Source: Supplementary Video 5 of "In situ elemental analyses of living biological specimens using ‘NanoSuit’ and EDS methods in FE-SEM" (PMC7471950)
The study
The authors put fresh, wet specimens (Drosophila larvae and leaf slices of the plant Aloe arborescens) into a high-vacuum scanning electron microscope. They test whether a thin layer made by polymerising natural surface substances with an electron beam or plasma can be used for imaging and elemental analysis, in comparison with conventional fixation.

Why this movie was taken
It is part of the introduction of Aloe as the plant specimen, and concerns the gel contained inside the leaf. It is an ordinary colour close-up of Aloe material, apparently by light microscopy, with no stain or fluorescent marker; the colours are natural. No electron beam or plasma treatment is mentioned for this movie. Elsewhere in the paper leaves were cut with a scalpel into cross-sections about 1 mm thick; whether this piece was cut that way is not stated. A slender out-of-focus object is in view; the text does not say what it is. Single panel, 322 frames; no clock, frame interval or scale bar is given.

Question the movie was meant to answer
What does the material inside an Aloe leaf look like, and what are its physical properties?

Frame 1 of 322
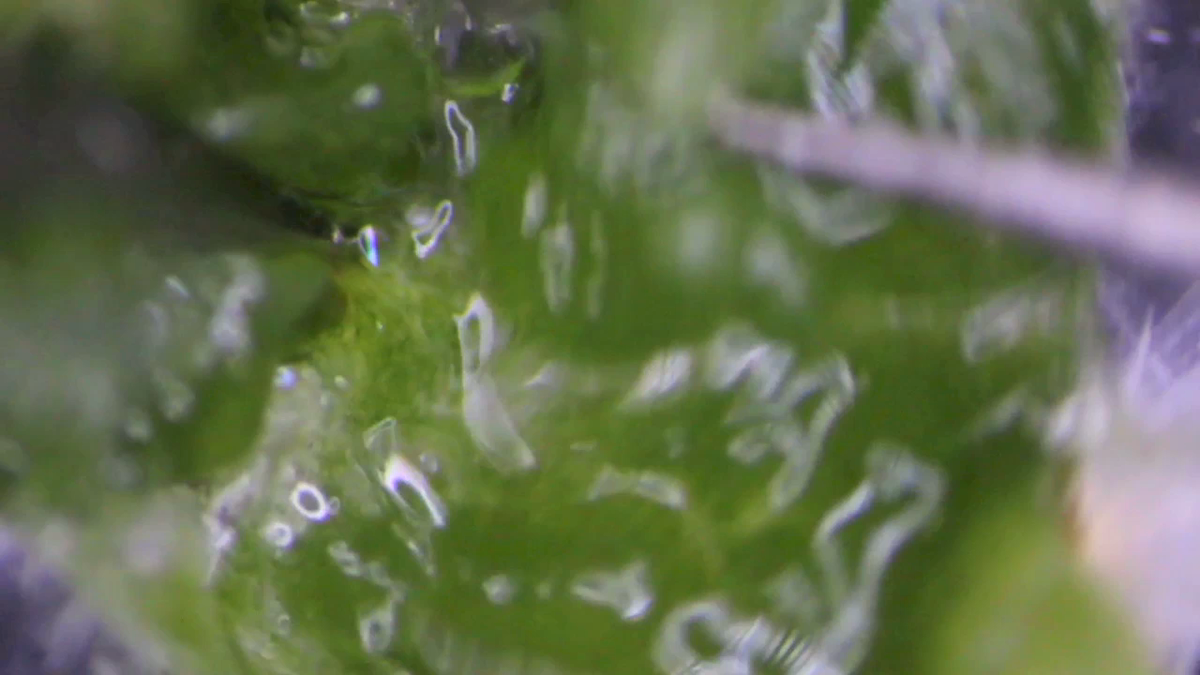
This is opened tissue of an Aloe leaf, a water-storing organ. In Aloe leaves generally, a waxy epidermis encloses a chlorophyll-rich photosynthetic layer, and inside that lies a core of large, thin-walled storage cells that hands water to the photosynthetic cells in drought [PMC9015807]. In the well-studied Aloe vera these cells also hold acetylated mannans such as acemannan, and acetylation raises the viscosity of that polymer [PMC6515206]. The long hydrated chains bind water and thicken the fluid, so breaking the cells releases the familiar gel, which I call mucilage here in the everyday sense.

The movie asks how that material behaves physically: whether it runs like water, holds its shape like a solid, or stretches and clings as a viscous or elastic polymer solution would. The slender object over the tissue is probably a probe for testing this, but the frame does not show it touching anything.

For now the tissue looks fresh and fully wet. Chlorophyll colours most of it, so photosynthetic tissue is present or shows through a clear layer. Smooth, curved highlights wrap its uneven surface, as expected from a continuous liquid or gel coat; the small bright rings are more likely images of the lamp in that wet surface than droplets or bubbles. Individual cells are not resolved, and a still image cannot separate thin sap from viscous gel; that needs deformation.

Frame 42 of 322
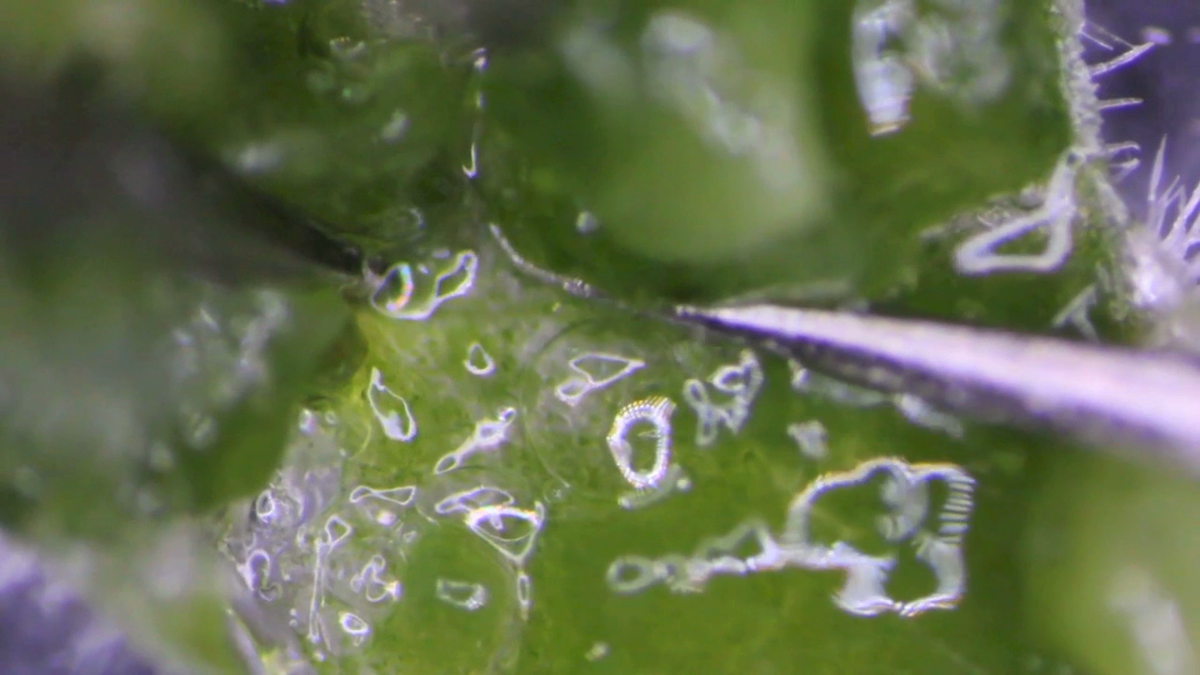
The probe now touches the wet tissue, and the leaf's mucilage coats it and is left as a fine line toward the contact point. After the leaf has been moved and refocused, the tapered end reaches the boundary between neighbouring lobes. Within a few frames its far part thins to a faint, curved, beaded strand, while the thick part of the shaft hardly moves. The tip may have drawn back a short way, leaving gel behind, or may have sunk beneath the surface film so that only a wet edge shows. Water usually pinches off quickly into drops, so a lasting thread would fit long, hydrated polysaccharide chains, probably acemannan-type mannans, but a thread is not proven here.

The coat also yields as a continuous, deformable layer: its reflections change shape and partly join while the tissue beneath stays in place. These bright outlines are probably reflections of a segmented ring lamp, so they report surface shape. Larger outlines mark flatter gel, while the crowded small ones near the tissue edge mark a bumpier surface, perhaps broken cells. A longer pull would test the stretching.

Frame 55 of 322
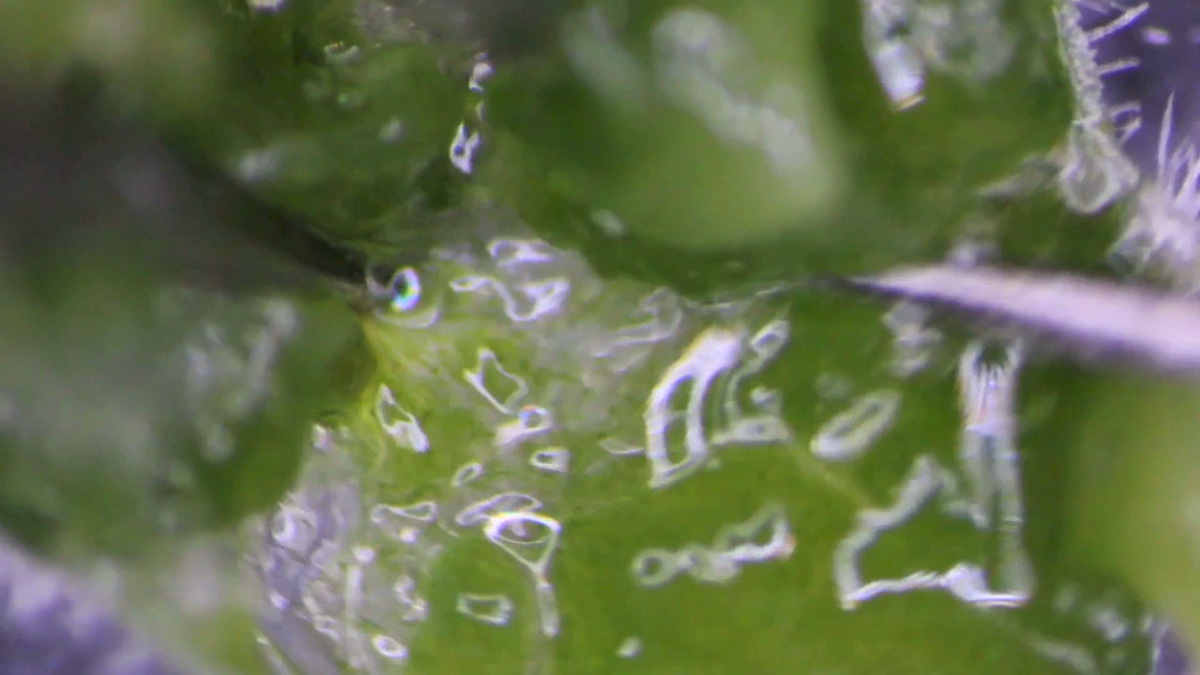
The mucilage follows the retreating probe instead of letting go, so it behaves as a cohesive, clinging layer. The tip barely moves at first, then withdraws faster at the end; a pale, translucent mass with fresh highlights now stands out at the old contact site, and a faint line or film edge runs from it toward the tip. The coat under the shaft also deforms, its highlights lengthening toward the instrument, as expected if gel wets the probe and is pulled up into a meniscus.

The earlier bright strand broke into spots and faded while the tip had hardly moved, so it was more likely the lit edge of a film than a discrete thread. Long hydrated mannans could supply the viscosity that slows drainage, with surface tension shaping the film. Most tissue stays nearly in place, although the edge of the piece shifts slightly, so some of the pull may reach the tissue. Elastic recoil has not been shown.

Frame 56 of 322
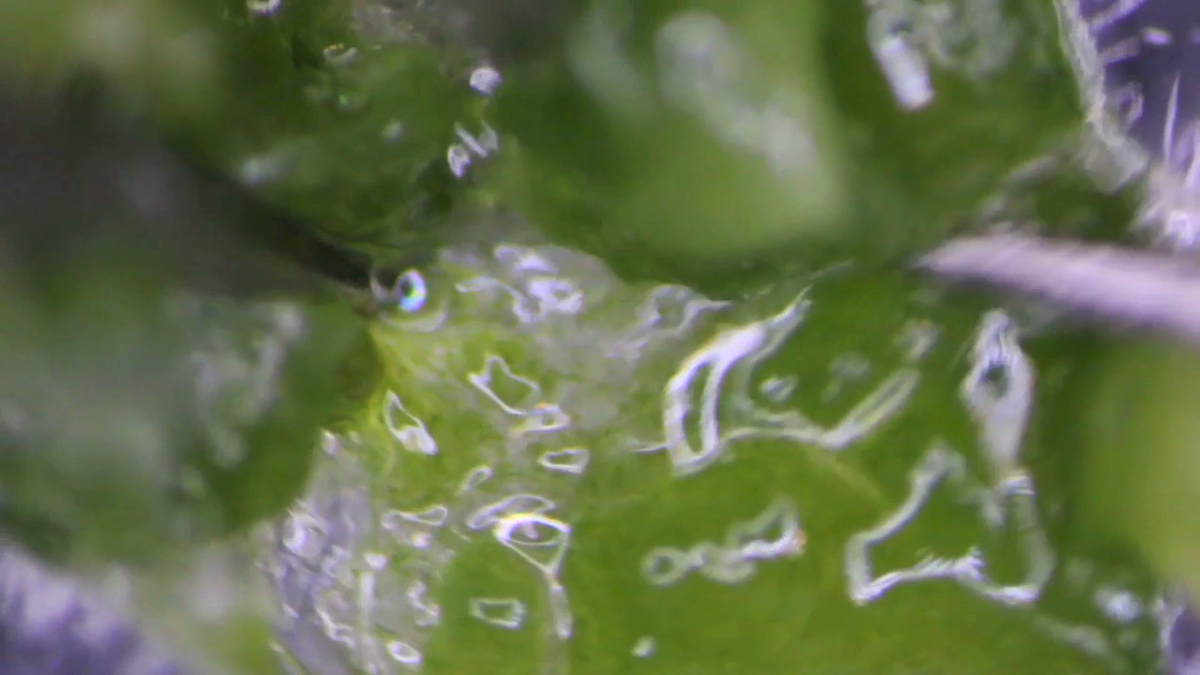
The mucilage coat is being reshaped as the probe withdraws quickly, and the whole preparation now moves a little with it. Highlights on the coat lengthen and sharpen toward the retreating tip, as expected if the gel surface is being pulled into a tapered ridge. A faint line continues toward the probe, but it runs along the edge of the upper lobe and cannot be followed to the blurred tip, so it could be the wet margin of the cleft as easily as a gel thread.

The lower lobe, the storage-tissue edge and the neighbouring upper lobe all shift the same way by a similar, small amount, so this is not separate tugging on one lobe. The probe may be dragging the whole piece, through gel or by direct contact, or the field may have moved slightly. The tip moves several times further than the tissue, so most of the separation is taken up by stretching or flow in the gel, or by detachment. Beneath the shaft, the highlight narrows into a teardrop, probably as the meniscus reshapes. No recoil is visible, so elasticity remains unproven.

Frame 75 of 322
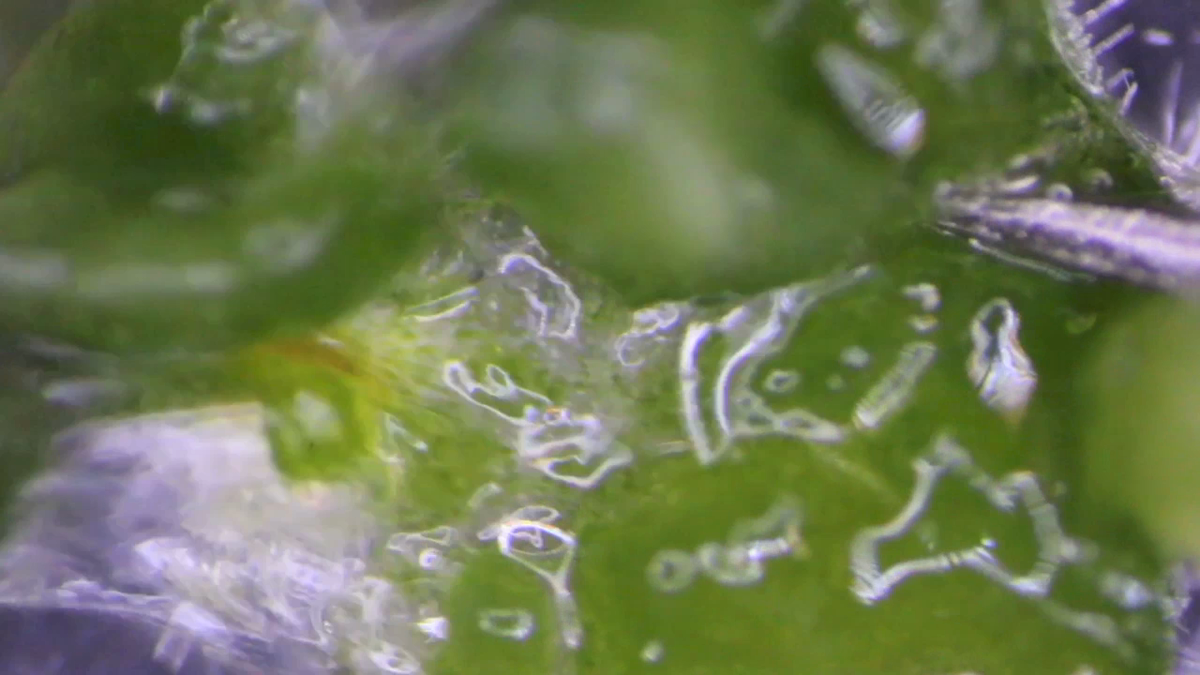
The tissue pieces now move relative to each other, and the mucilage between them shears and reshapes while staying continuous. The probe has stopped, so the pull comes from elsewhere, perhaps an unseen second tool. The gel surface deforms first: the broad reflection in the cleft shrinks to a short mark, while one on the upper lobe reaches toward the tip. The far-side lobes then shift abruptly, exposing the background, a streaked mass of clear material at the tissue edge, and a discoloured spot at the junction, perhaps oxidised wound tissue or aloin-bearing latex.

Near that junction the wet surface redraws into longer, looped reflections, whereas the lobe beside the probe hardly moves. A cohesive mucilage film probably flows and spreads the strain, sparing the anchored tissue. The cleft reflection regains its breadth and the upper one pulls back, but returning surface angles could do this without elastic recoil.

The tip is now sharp and no thread runs to it, so nothing here shows gel still joining it to the earlier contact site.

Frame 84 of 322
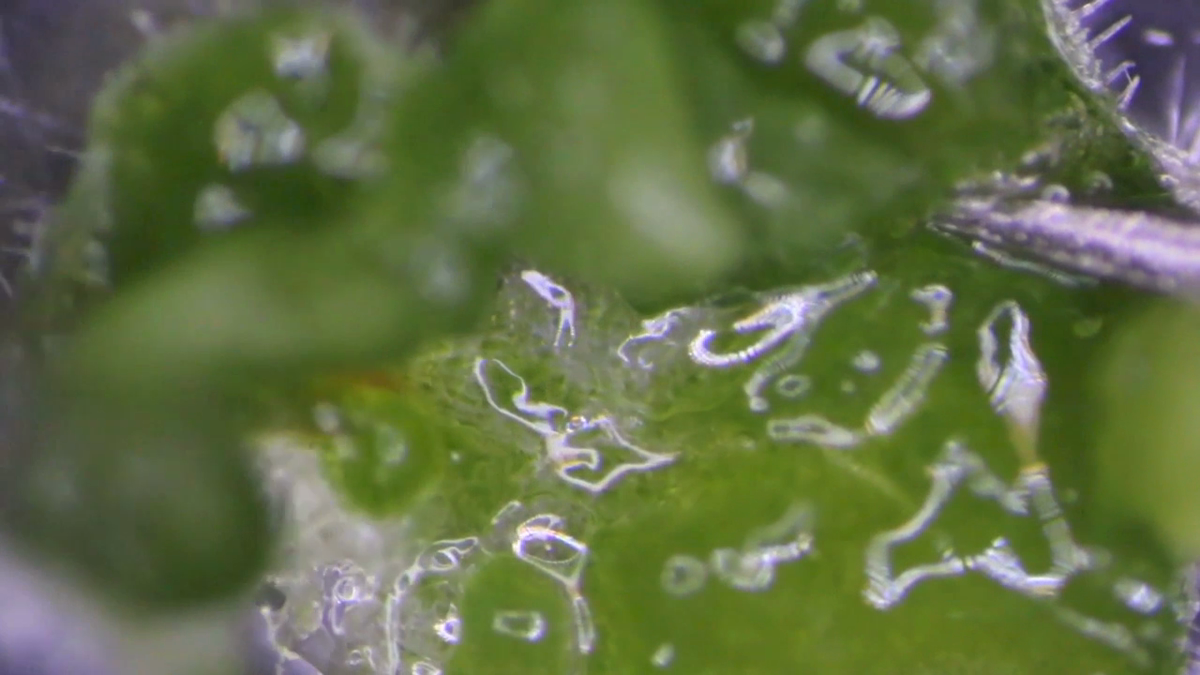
The far-side tissue is closing back over the gap it had just opened, and the mucilage keeps reshaping around the junction without visibly tearing. A rounded lobe advances toward the junction, slowly at first and then faster, hiding the background and part of the discoloured spot. Its blur suggests it is lifted or folded above the rest. A freely recoiling piece should start fast and then slow down, so an unseen tool probably drives this one, and elasticity is still unproven.

The gel responds along the cleft, where paired reflections quickly join into a loop that then narrows to a hook. On the near lobe, the teardrop reflection lengthens until it links with the larger outline below it, although the probe stays put and the underlying tissue shifts only slightly. The gel there probably flows or relevels, but a slight surface tilt could also contribute. Beside the green tissue, the pale, ring-marked material now looks like a clear layer extending past its edge, probably mucilage with some colourless storage tissue.

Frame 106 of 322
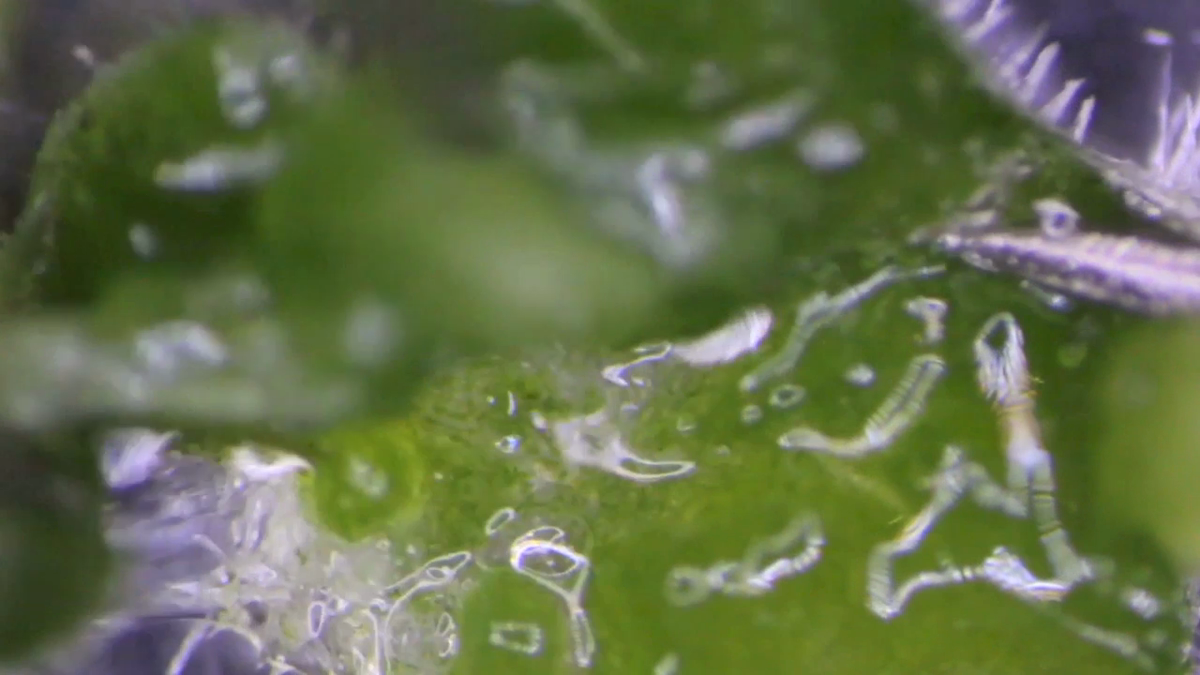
The mucilage now spans a gap between leaf pieces, so it coheres as a sheet or web instead of running off like water. A large, blurred green mass with a dark band sweeps in, hides the junction and then clears, probably a leaf flap carried close to the lens by a tool or fingers. This supports external handling over recoil, although the hidden stretch of gel cannot be followed.

Once uncovered, the rounded lobe has withdrawn from the junction. Clear, wrinkled material extends from the green edge toward it across bare background, with fine streaks running roughly along the direction of separation. Stretched, entangled mannans could make such a sheet, but torn walls of colourless storage cells could contribute to the streaks.

At the junction, the looped reflections have given way to a whitish patch, and the cleft highlight broadens, then splits, so the film there was reworked. The near lobe also shifts slightly and its reflections change modestly while the flap is close, and they stay changed. A little of the load or a small tilt therefore reaches it, though far less than the junction.

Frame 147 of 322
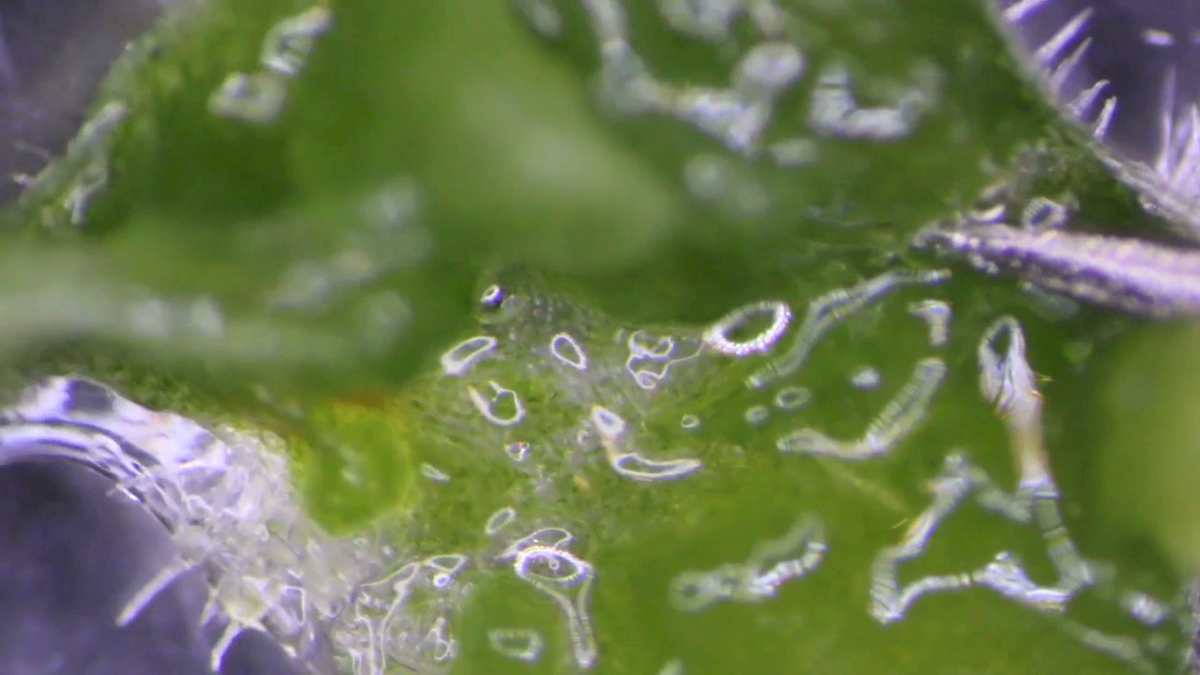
The mucilage holds together as a suspended sheet under tension, which a watery sap would be unlikely to do. As the covering flap clears, the clear material goes from a bunched, wrinkled mass to a streaked sheet drawn away from the green tissue. It then changes slowly, until late in the interval its fine streaks give way to smoother, parallel bands along an inward-curving free edge. Entangled, hydrated mannans probably carry the load while surface tension and flow smooth the film, though a change in pull or tilt could also do this.

The pale rim at its base looks like packed, rounded, clear units, probably colourless storage cells, so torn walls may reinforce the sheet.

At the junction, the whitish patch and the filled cleft reflection open early into separate, lasting rings. The film there has probably settled into smooth, curved patches after being disturbed. The near lobe is unchanged, and without a visible release, elasticity remains untested.

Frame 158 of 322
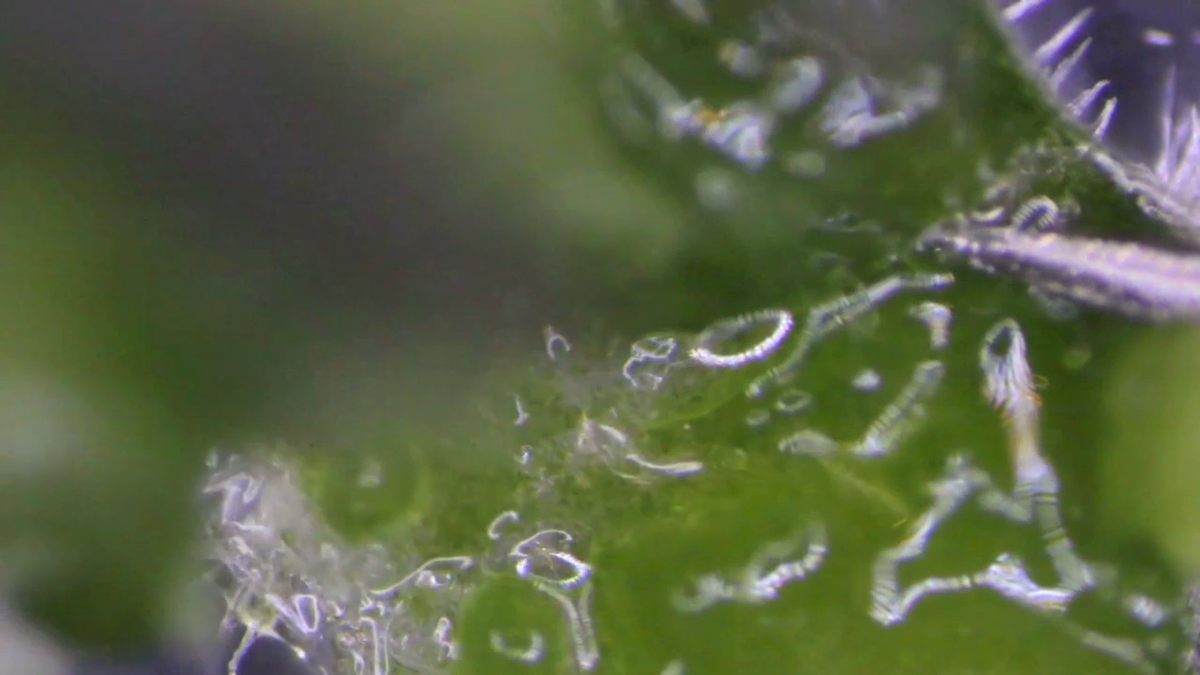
The mucilage sheet stays attached to the storage tissue while it is slowly reworked, and then it is hidden before any release can be judged. At first its inward-curving free edge shifts and tightens toward its base, and the smooth bands beside it bunch closer together. The far-side flap moves slightly over the same period, so the gel is probably slackening or being redirected as its support moves, with viscous flow taking up the change.

A blurred mass then sweeps in quickly, probably a flap or tool close to the lens, and covers most of the sheet. The clear material still visible at the base looks crumpled and folded, which fits lost tension, but the hidden part could still be stretched, and recoil is not shown.

Around the junction, many closed rings become partial arcs almost together, even on barely moving tissue. The mass probably blocks part of the ring lamp, so these changes are not evidence of gel flow.

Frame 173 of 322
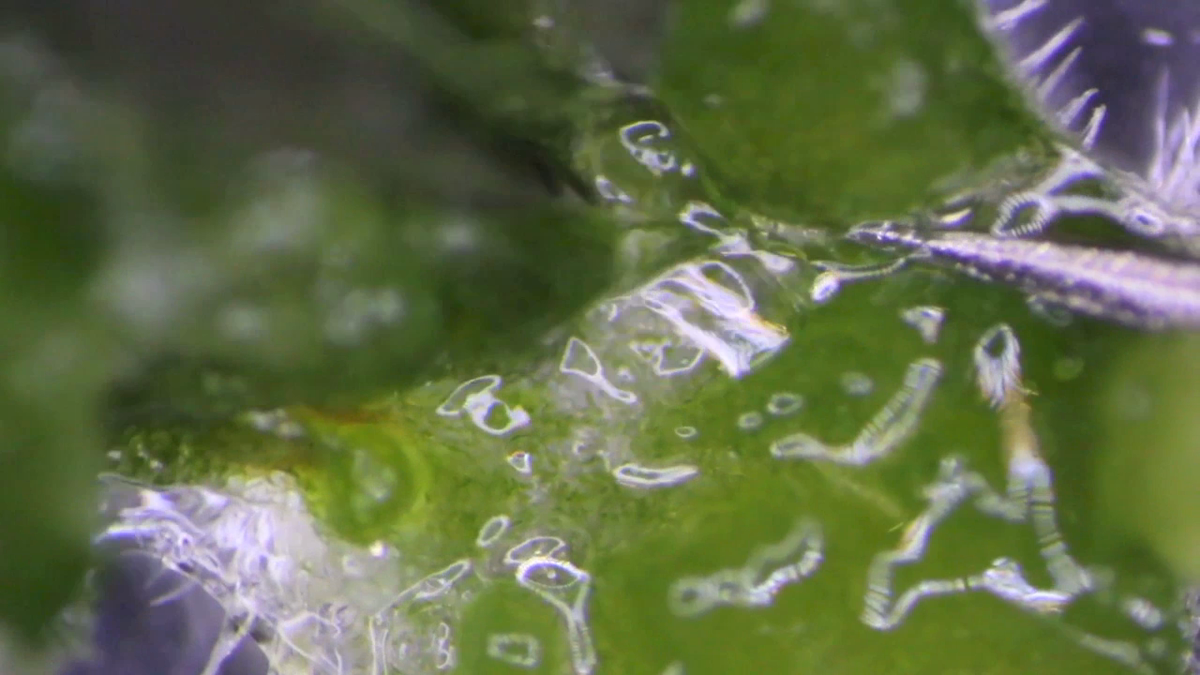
The mucilage in the cleft is being sheared and drawn out as the far-side tissue shifts, and it still joins the pieces. Movement comes in two phases. First, a quick shift brings the upper lobe into a new position, and the smooth oval reflection in the cleft gives way to a creased, angular patch. A dark, tapered strip then lies beside the flap and points into the cleft, probably a tool such as forceps, which would explain the handling suspected so far. As the flap draws back slowly, the patch skews into roughly parallel ridges and new looped reflections appear between flap and upper lobe. The gel is probably wrinkling under shear faster than surface tension can smooth it, as a viscous, entangled mannan solution could, though torn cell walls may help form the ridges.

At the storage-tissue edge, clear streaked material again extends toward the flap, so the crumpling did not mean detachment; fresh stretching and simple uncovering both contribute. Nearby arcs close back into rings as the flap clears, supporting lamp shading. The near lobe's coat hardly changes, so strain remains local, and without a release elasticity is still untested.

